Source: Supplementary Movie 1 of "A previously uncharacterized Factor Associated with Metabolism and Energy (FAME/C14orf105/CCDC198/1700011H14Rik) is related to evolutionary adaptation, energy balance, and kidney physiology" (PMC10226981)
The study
The authors study FAME, a protein whose function had not been described. They compare its sequence between animal groups, look at where it is made and where it sits in cells, search for binding partners, and test knockout mice and cell lines.

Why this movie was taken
It is part of the basic description of the protein in living cells. HEK293T cells (a human cell line) were transfected with a plasmid for mouse FAME fused to EGFP, so green shows the overexpressed fusion protein; transfected cells can lie beside cells without it. No drug treatment is mentioned. The file has two clips in sequence: first a single cell at high magnification, green on black, with a red clock in minutes; then a cluster of cells at lower magnification, green over a grey image of the cells. A black arrow in the second clip is added by the authors. Confocal imaging; the methods give two images per second and about 7 min of tracking on average, until bleaching, but not for each clip. Many frames in the file are repeats. No scale is stated.

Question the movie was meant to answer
Where is FAME-EGFP in living cells, and does its distribution change over time, within a cell or between neighbouring cells?

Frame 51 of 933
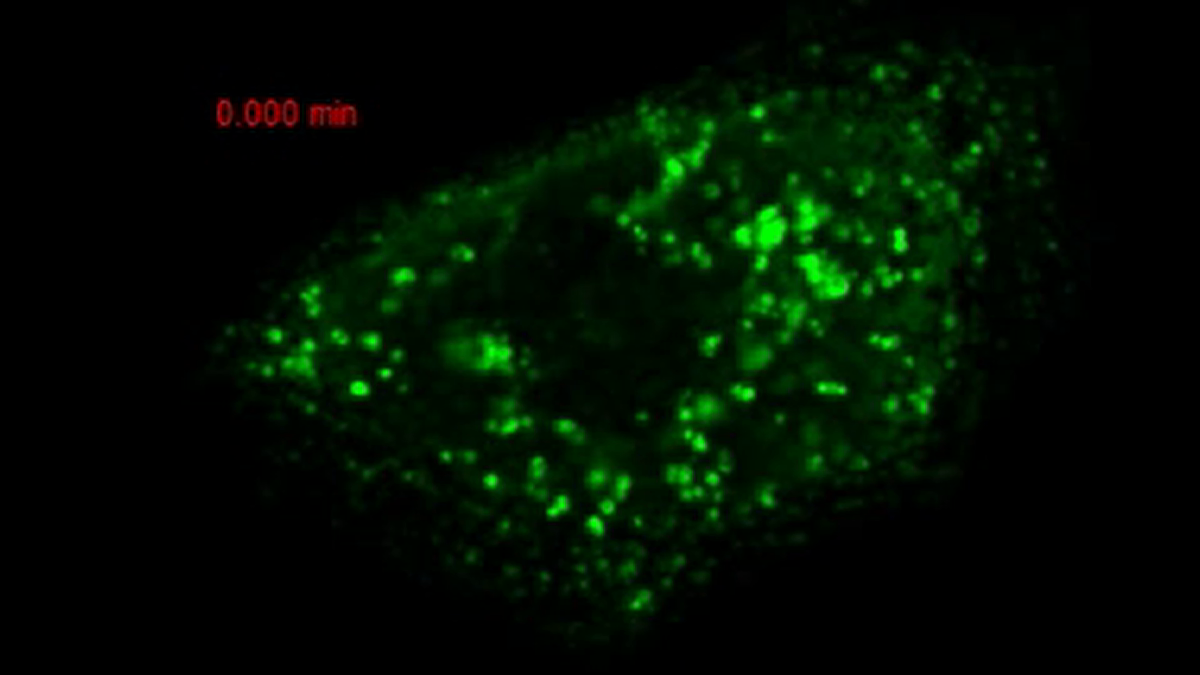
A HEK293T cell is making mouse FAME fused to EGFP from a transfected plasmid, and most of the visible protein is gathered on discrete bodies in the cytoplasm rather than dissolved through it. Well over a hundred separate puncta of varied size fill the cytoplasm, over only a weak diffuse signal. The dark central area they surround is probably the nucleus, which would mean the fusion is largely kept out of it. Larger clumps sit beside this area, where Golgi, recycling endosomes and lysosomes often gather in cultured cells, while finer dots reach the cell's tapered end and thin margins. A faint band along one edge could be protein at the plasma membrane or cytoplasm in a thin rim.

The puncta are probably vesicles carrying FAME on their membrane or as cargo. Such carriers normally move along microtubules by kinesin and dynein, pause, fuse and exchange material with the cell surface. Overexpressed protein can also form aggregates or condensates, and no organelle marker separates these options here. Motion will help: directed runs would favour transported vesicles, whereas jiggling in place would fit tethered organelles or aggregates. The clock reads zero, so this is the cell's starting distribution, against which any redistribution can be judged.

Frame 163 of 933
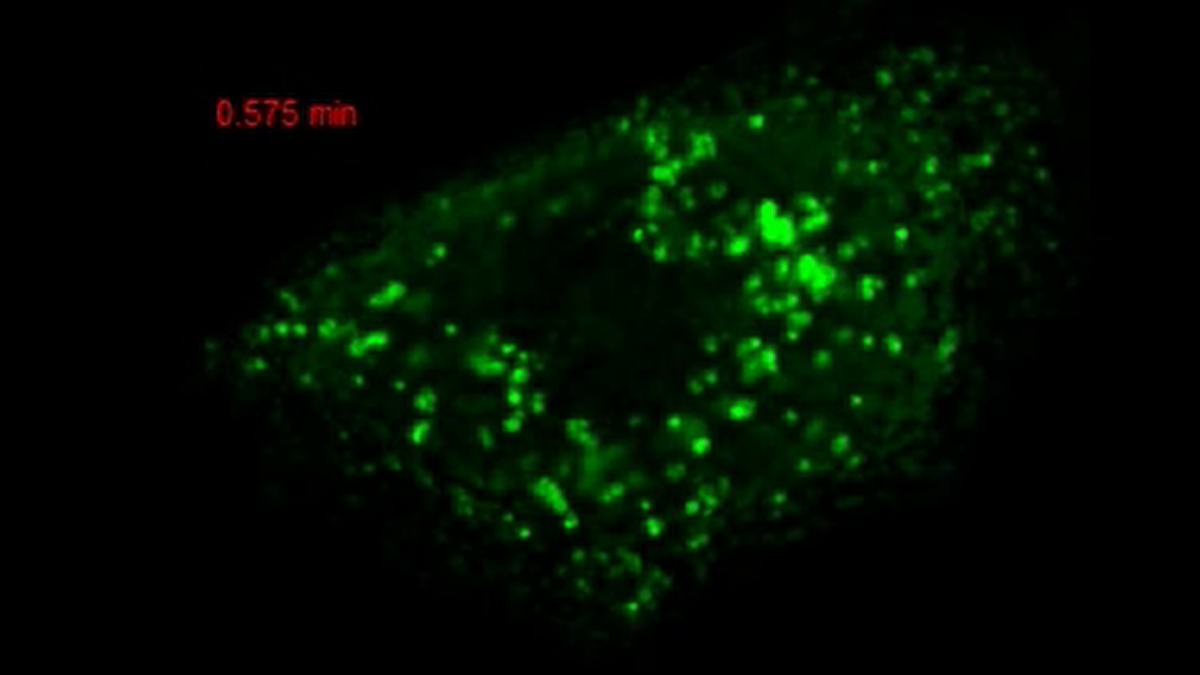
The FAME-EGFP bodies are being moved individually through a cell whose overall layout holds steady. In about 35 seconds most small puncta have changed position, while the two large clumps beside the presumed nucleus stay nearly in place, so the whole cell has not simply shifted. Most bodies wander, but a few run nearly straight: one heads away from the nucleus and covers about a fifth of the nuclear width in under eight seconds. On the opposite side of the nucleus, a compact cluster loosens into a short chain of separate puncta, so at least some clumps are groups of bodies rather than single solid masses.

Straight runs among wandering neighbours favour vesicles carried in short motor-driven steps along microtubules, and held longer near the nucleus, over one fixed aggregate. Endosomes in other cells show this stop-and-go motion, with a less mobile perinuclear pool (PMC9845747). Small condensates could also drift, and puncta can enter or leave the focal plane, so transport is not proven. The central area stays dark, and FAME shows no net shift toward the nucleus or the cell edge: its carriers rearrange while its overall distribution persists.

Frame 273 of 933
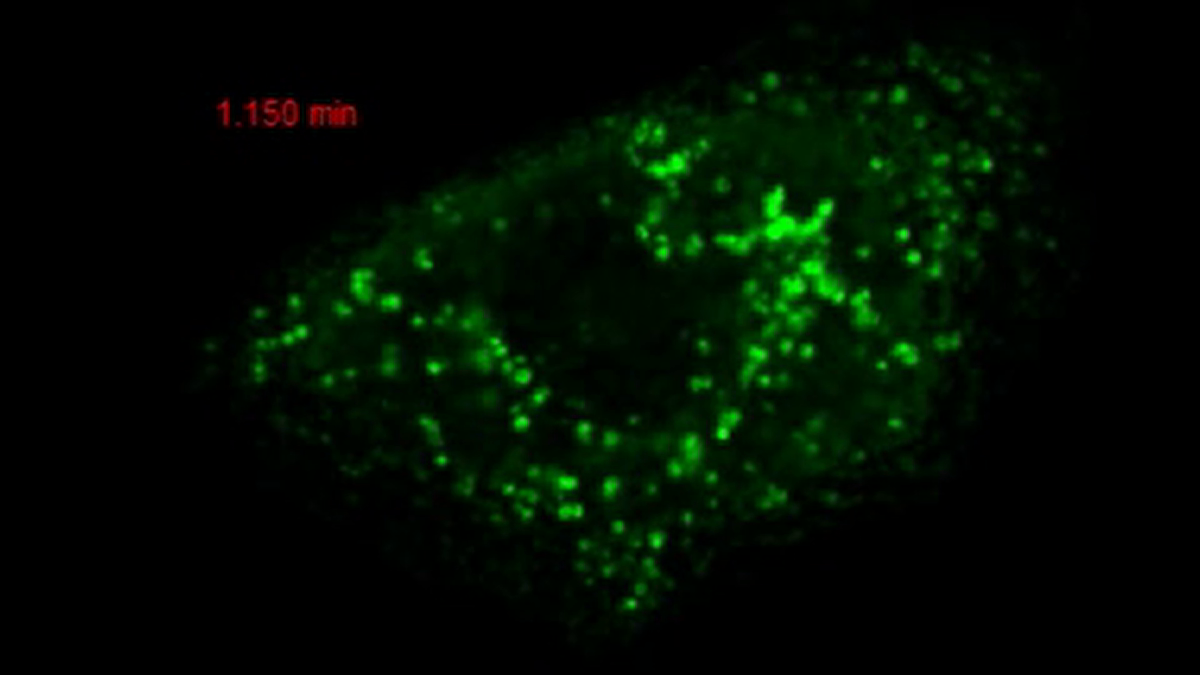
The large FAME-EGFP clumps beside the presumed nucleus are now remodelling too, while staying in the same region. Still compact at about 0.78 min, they begin to open by 0.86 min, and by 1.15 min they form a branched array with bead-like arms. They therefore look like clusters of smaller bodies rather than solid aggregates, although fused or tubulating endosomes would look similar at this resolution. On the opposite nuclear flank, the loose group draws into a row along the nuclear border, where bodies may be lining up on microtubules or simply packing against the nucleus.

Neighbouring bodies rearrange in different ways while the cell outline barely changes, so whole-cell drift cannot explain this. Motor-driven transport, with temporary tethering near the nucleus, remains the likeliest cause, but movement through the focal plane could contribute. The fusion still reaches the tapered end and margins and stays low in the presumed nucleus: local organisation changes within a steady cell-wide distribution.

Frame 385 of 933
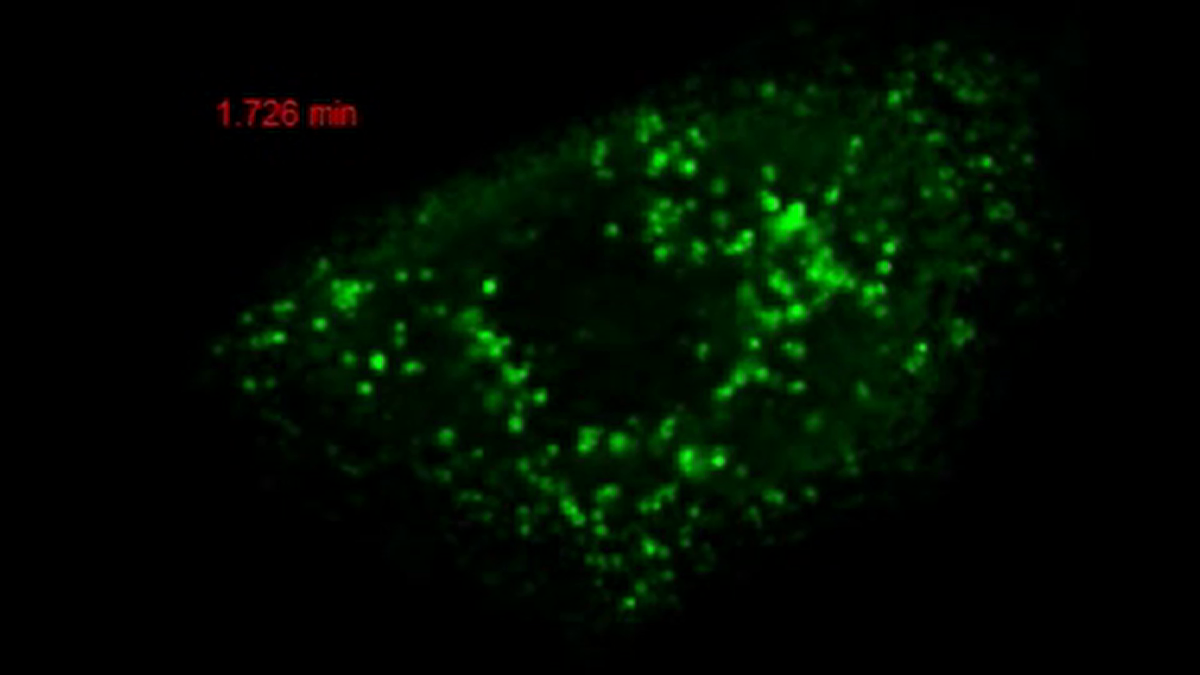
The FAME-EGFP bodies beside the presumed nucleus keep regrouping, and the branched array turns out to be short-lived. Its prongs draw together between about 1.24 and 1.43 min, leaving a compact core. From about 1.54 min a short file of puncta lies outside that core, where one prong had been, and by 1.73 min it reaches further toward the cell edge. The bodies just below spread into an open arc, and scattered puncta farther along the nuclear border gather into a short rod that persists.

Gathering and loosening within half a minute fits vesicles that tether reversibly and are pulled by opposing motors better than steadily growing aggregates. The outward file is probably following a microtubule, although individual bodies cannot be tracked with certainty, and fusion or focal shifts could mimic some regrouping. The row on the opposite nuclear flank largely holds, so mobility differs locally. FAME remains concentrated around the nucleus and present at the margins, with no net redistribution.

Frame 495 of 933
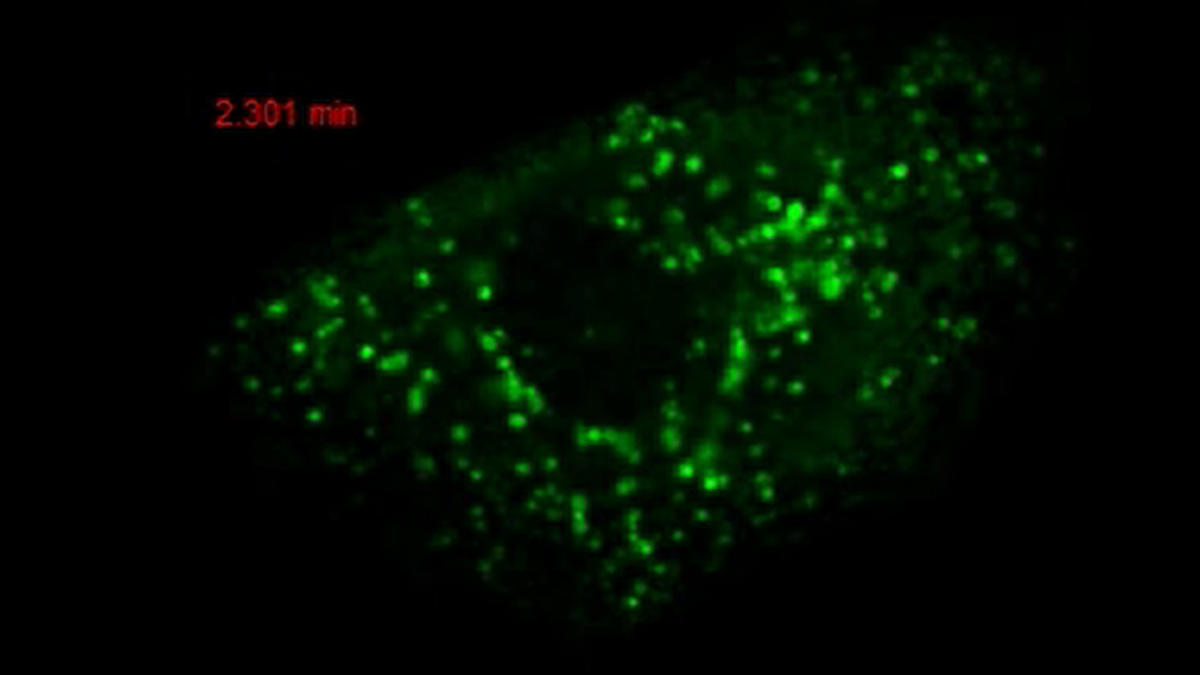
FAME-EGFP bodies are increasingly lining up along the border of the presumed nucleus, while the cluster beside it keeps exchanging shapes. The short rod noted earlier turns from oblique to parallel with that border by about 2.02 min and stays there. Two separate bodies at the lower border become joined by a bar by about 2.1 min. Such lines could form where vesicles share perinuclear microtubules or are confined against the nucleus; fusion or tubulation of endosomes would look alike here.

In the cluster, the open arc rounds up by about 2.02 min and loosens again by 2.30 min, while a beaded row now links the core to puncta on its nuclear side. Toward the tapered end, a clump breaks into spaced bodies. The rod's persistence suggests tethering at some sites, whereas the arc's quick reversal again argues against steadily growing aggregates. The fusion remains low in the presumed nucleus and present at the margins, so its cell-wide distribution is unchanged.

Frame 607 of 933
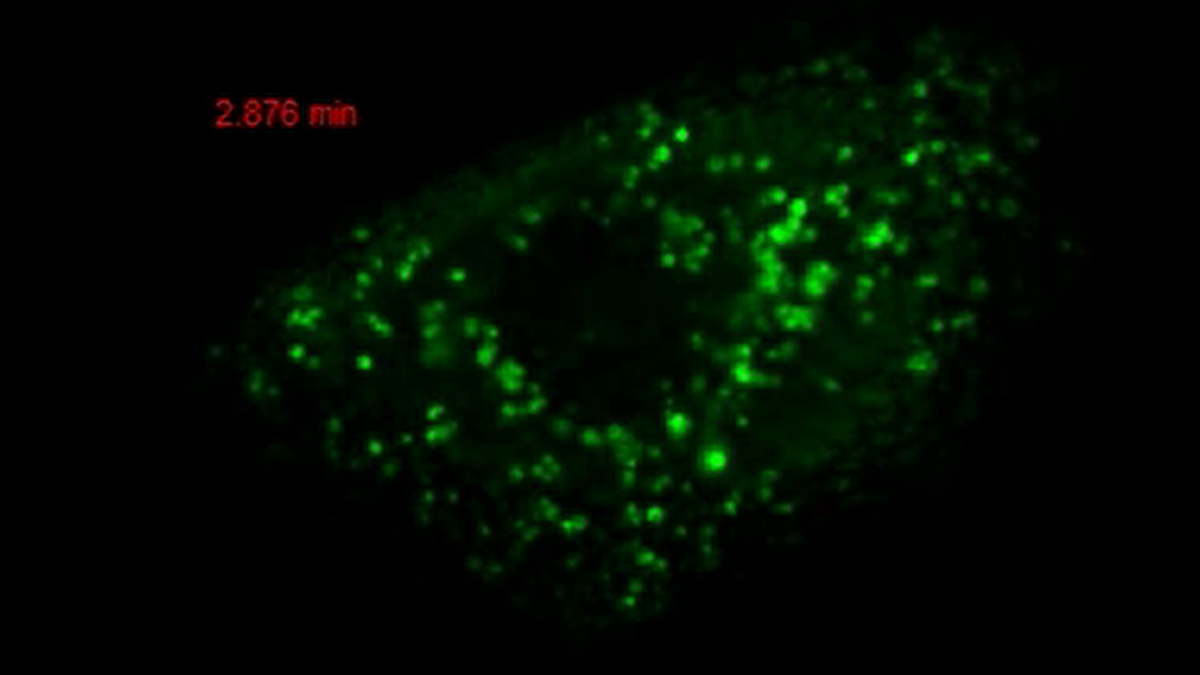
FAME-EGFP bodies both disperse and coalesce along the border of the presumed nucleus, so the lines that formed there are temporary. The rod shortens into a clump by about 2.49 min and is a loose group of smaller bodies by 2.88 min. The bar at the lower border holds until about 2.58 min, then breaks up. This corrects my suggestion of increasing alignment and lasting tethering there.

Close to that bar, two puncta and a hazy patch draw together by about 2.58 min into one bright, round body that stays compact and nearly still through 2.88 min. Its brightness nearly doubles while the total for the small area around it stays about constant, so FAME already there has been gathered, and a new body rising into focus is a poorer explanation. Homotypic fusion of endosomes or tight clustering could do this, though condensates can also coalesce. Elsewhere, the main cluster briefly forms a rod at about 2.67 min, then loosens into a beaded chain. Reversible, motor-driven clustering still fits best, with FAME's cell-wide distribution unchanged.

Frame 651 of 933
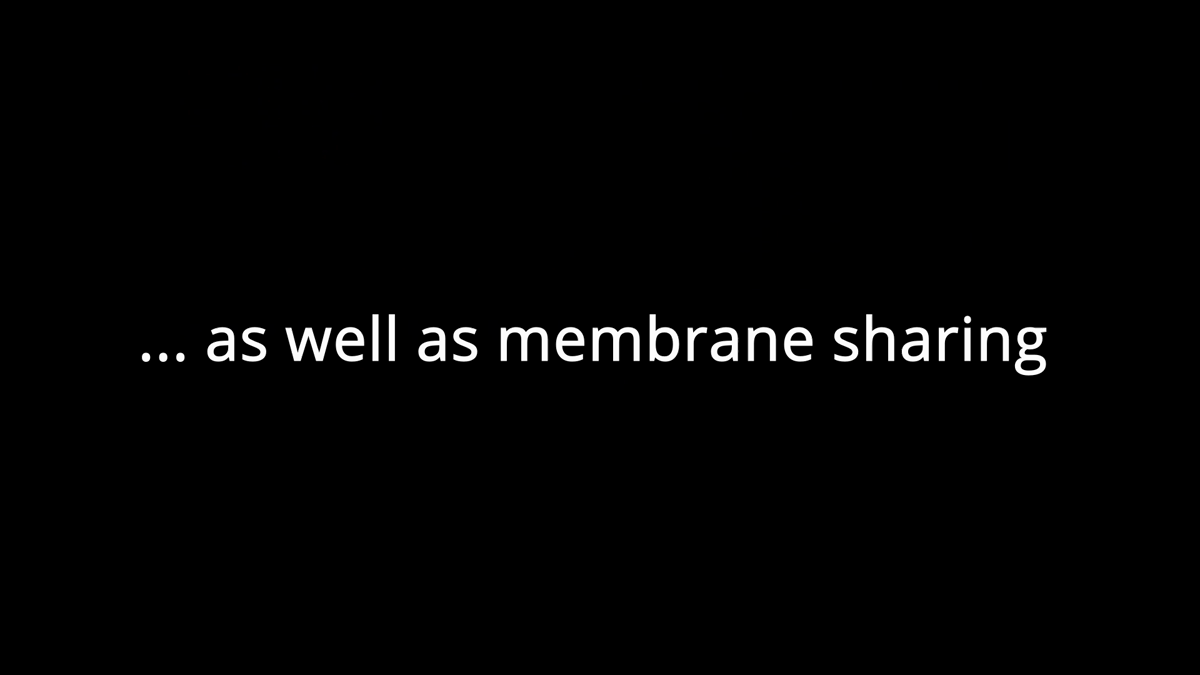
The first cell ends with its FAME-EGFP bodies still regrouping locally and their cell-wide layout unchanged after about 3.1 min. Beside the nucleus, clumps in the main cluster separate into smaller, spaced bodies by about 2.99 min, while a short rod persists at its outer end. The bright round body near the lower nuclear border holds its place through 3.03 min, then looks elongated at 3.08 min. A neighbour may have docked there, or it may be two bodies starting to part; the clip stops too soon to tell. Reversible clustering of probable vesicles remains the best reading, still without an organelle marker.

The authors' caption now introduces "membrane sharing", a claim this cell cannot test. FAME-bearing membrane could pass between cells through thin bridges, released vesicles or nibbling of a neighbour's membrane. Convincing evidence would be labelled material entering a separate cell, rather than overlap, simple contact or a bridge left from division.

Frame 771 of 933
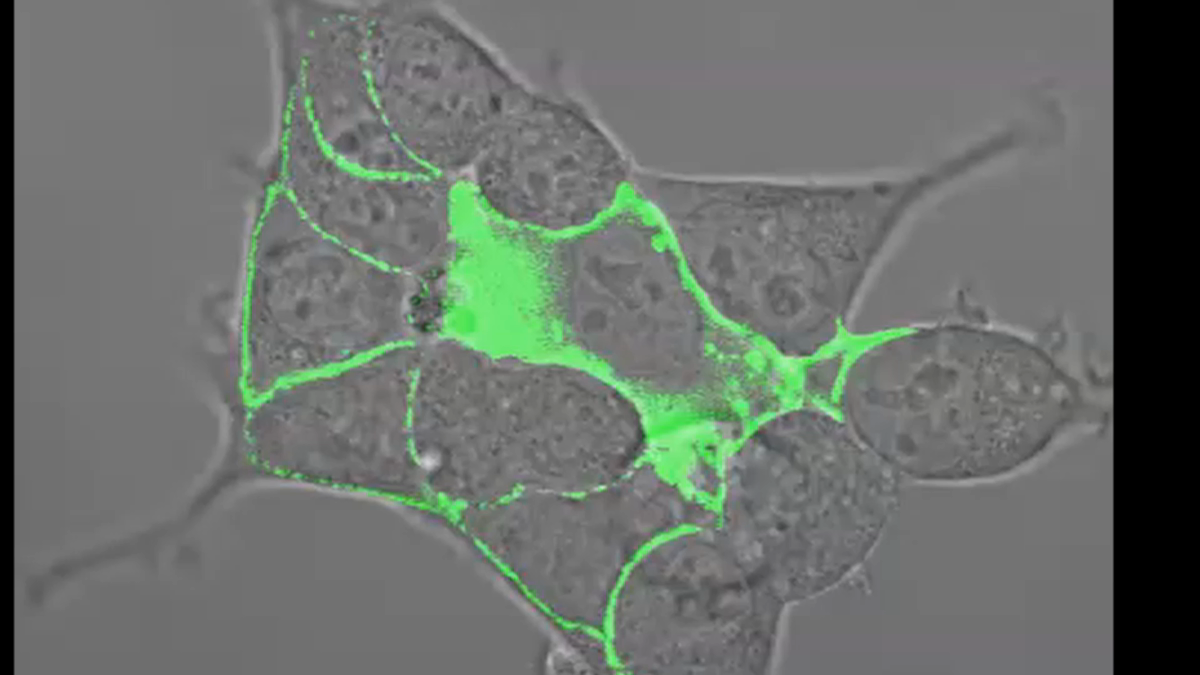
In this new cluster, one HEK293T cell carries far more FAME-EGFP than its neighbours, and the fusion also marks borders well beyond that cell's body. Its cytoplasm is filled, with rounded bodies near one end of the nucleus, while the nucleus, recognisable by its nucleoli in transmitted light, stays dark. This supports the earlier reading of nuclear exclusion. Here FAME clearly concentrates at cell edges, so the faint rim in the first cell was plausibly plasma membrane.

Neighbours have almost no signal inside yet are outlined by continuous or beaded lines, some several cells away. The oval cell is labelled only where a forked process from the bright cell meets it, which suggests thin protrusions squeezed between cells. Elsewhere, labelled free edges could be wrapping protrusions, transferred membrane, or weak expression in those cells themselves, which a saturated display would not separate. This is a starting pattern: no transfer has been seen happening.

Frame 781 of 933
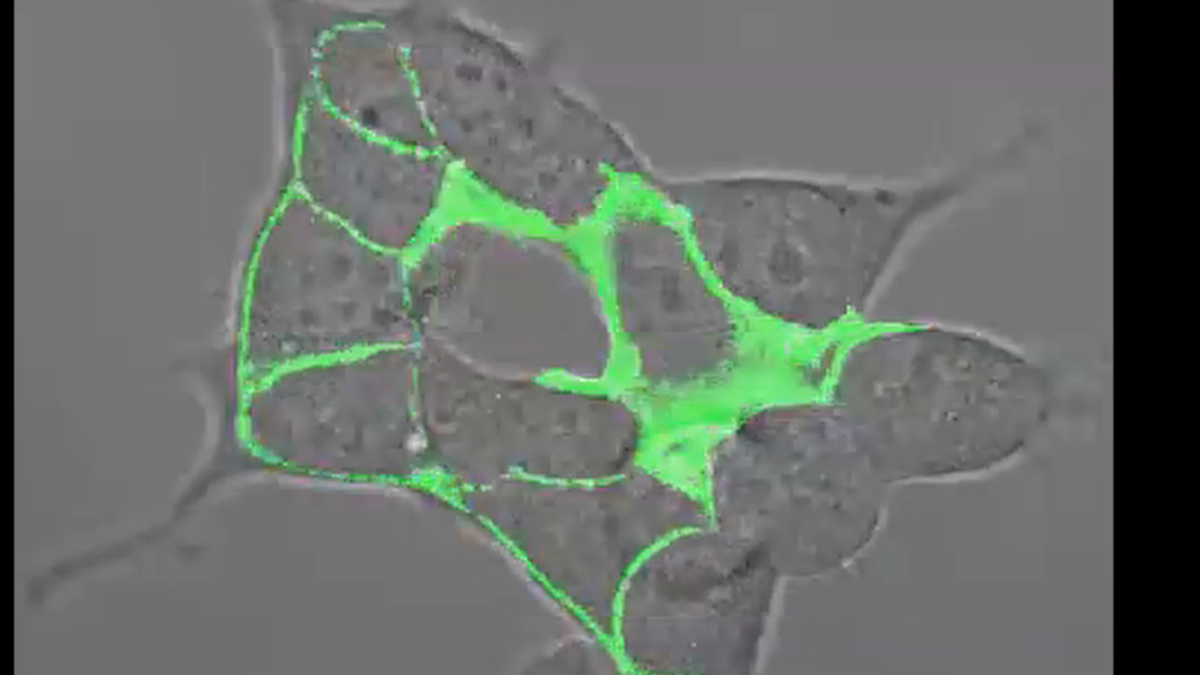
The FAME-rich cell withdraws the broad lobe at one end of its nucleus, so its labelled cytoplasm now runs as bands around a smooth, clear area. That area opens at once and then widens, lacks cytoplasmic texture and resembles the medium outside the cluster, while the dark nucleus beside it keeps its place. A gap left by a retracting lobe therefore fits better than a swollen vacuole. Fine detail softens across the whole cluster at the same time, but video compression explains that, so a change of focus need not be invoked.

The neighbours' FAME-marked borders mostly persist although this lobe has gone, and the loop around the uppermost small cell becomes more complete. These outlines therefore do not depend on thin extensions from that lobe, which weakens my suggestion of squeezed protrusions for the more distant cells and leaves weak expression of their own, or other overlying sheets. The neighbours' interiors and the bright cell's nucleus stay dark, so nothing here shows FAME being transferred.

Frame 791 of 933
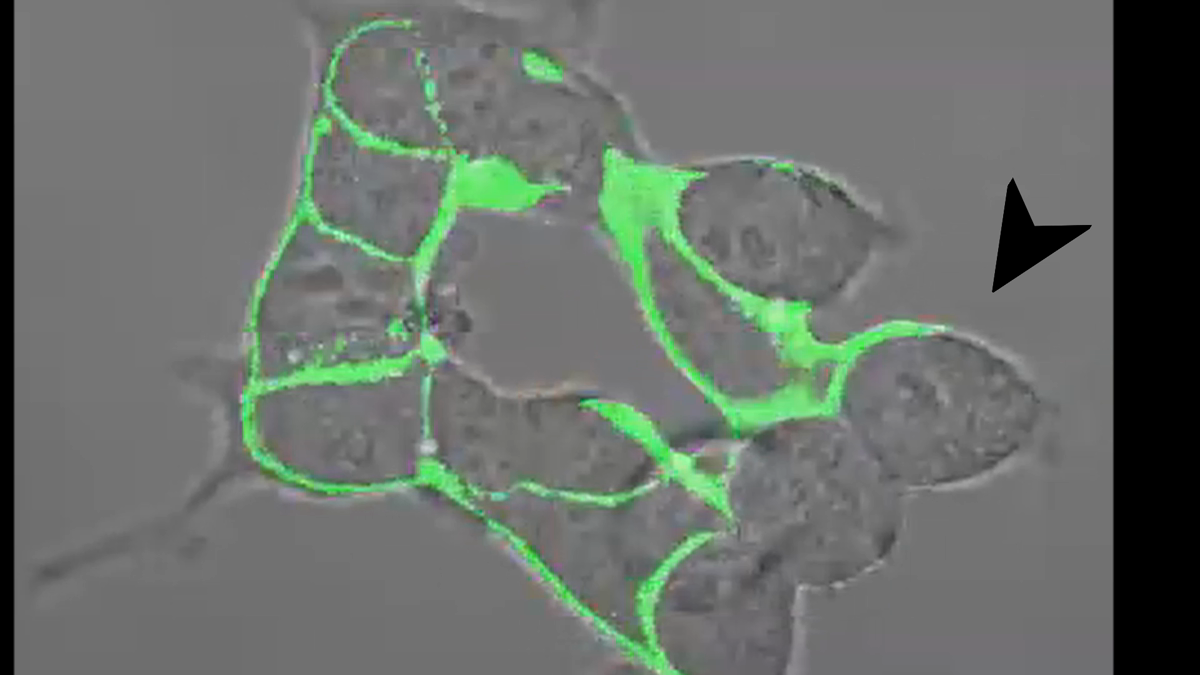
The cells around the clear area are now pulling apart, and the FAME-rich cell is drawn into separate lobes as that gap widens. The labelled band along its upper side breaks first, leaving a tapered end with a fine thread like a retraction fibre. The junction below then splits too. The upper right-hand neighbour loses its long process and rounds up, so retraction is not confined to the FAME-rich cell; actomyosin tension across the cluster is the probable cause.

FAME-marked membrane holds on to neighbours during this remodelling. It extends further and more thickly along the oval cell's edge, near the authors' arrow. New patches appear on the free edges of two upper cells, and puncta brighten beside a thickened border inside a left-hand neighbour. These are candidates for transferred or engulfed membrane, but protrusions still joined above or below this plane would look the same. For the left-hand neighbour, whose borders thicken at the same time, rising expression of its own is a further possibility.

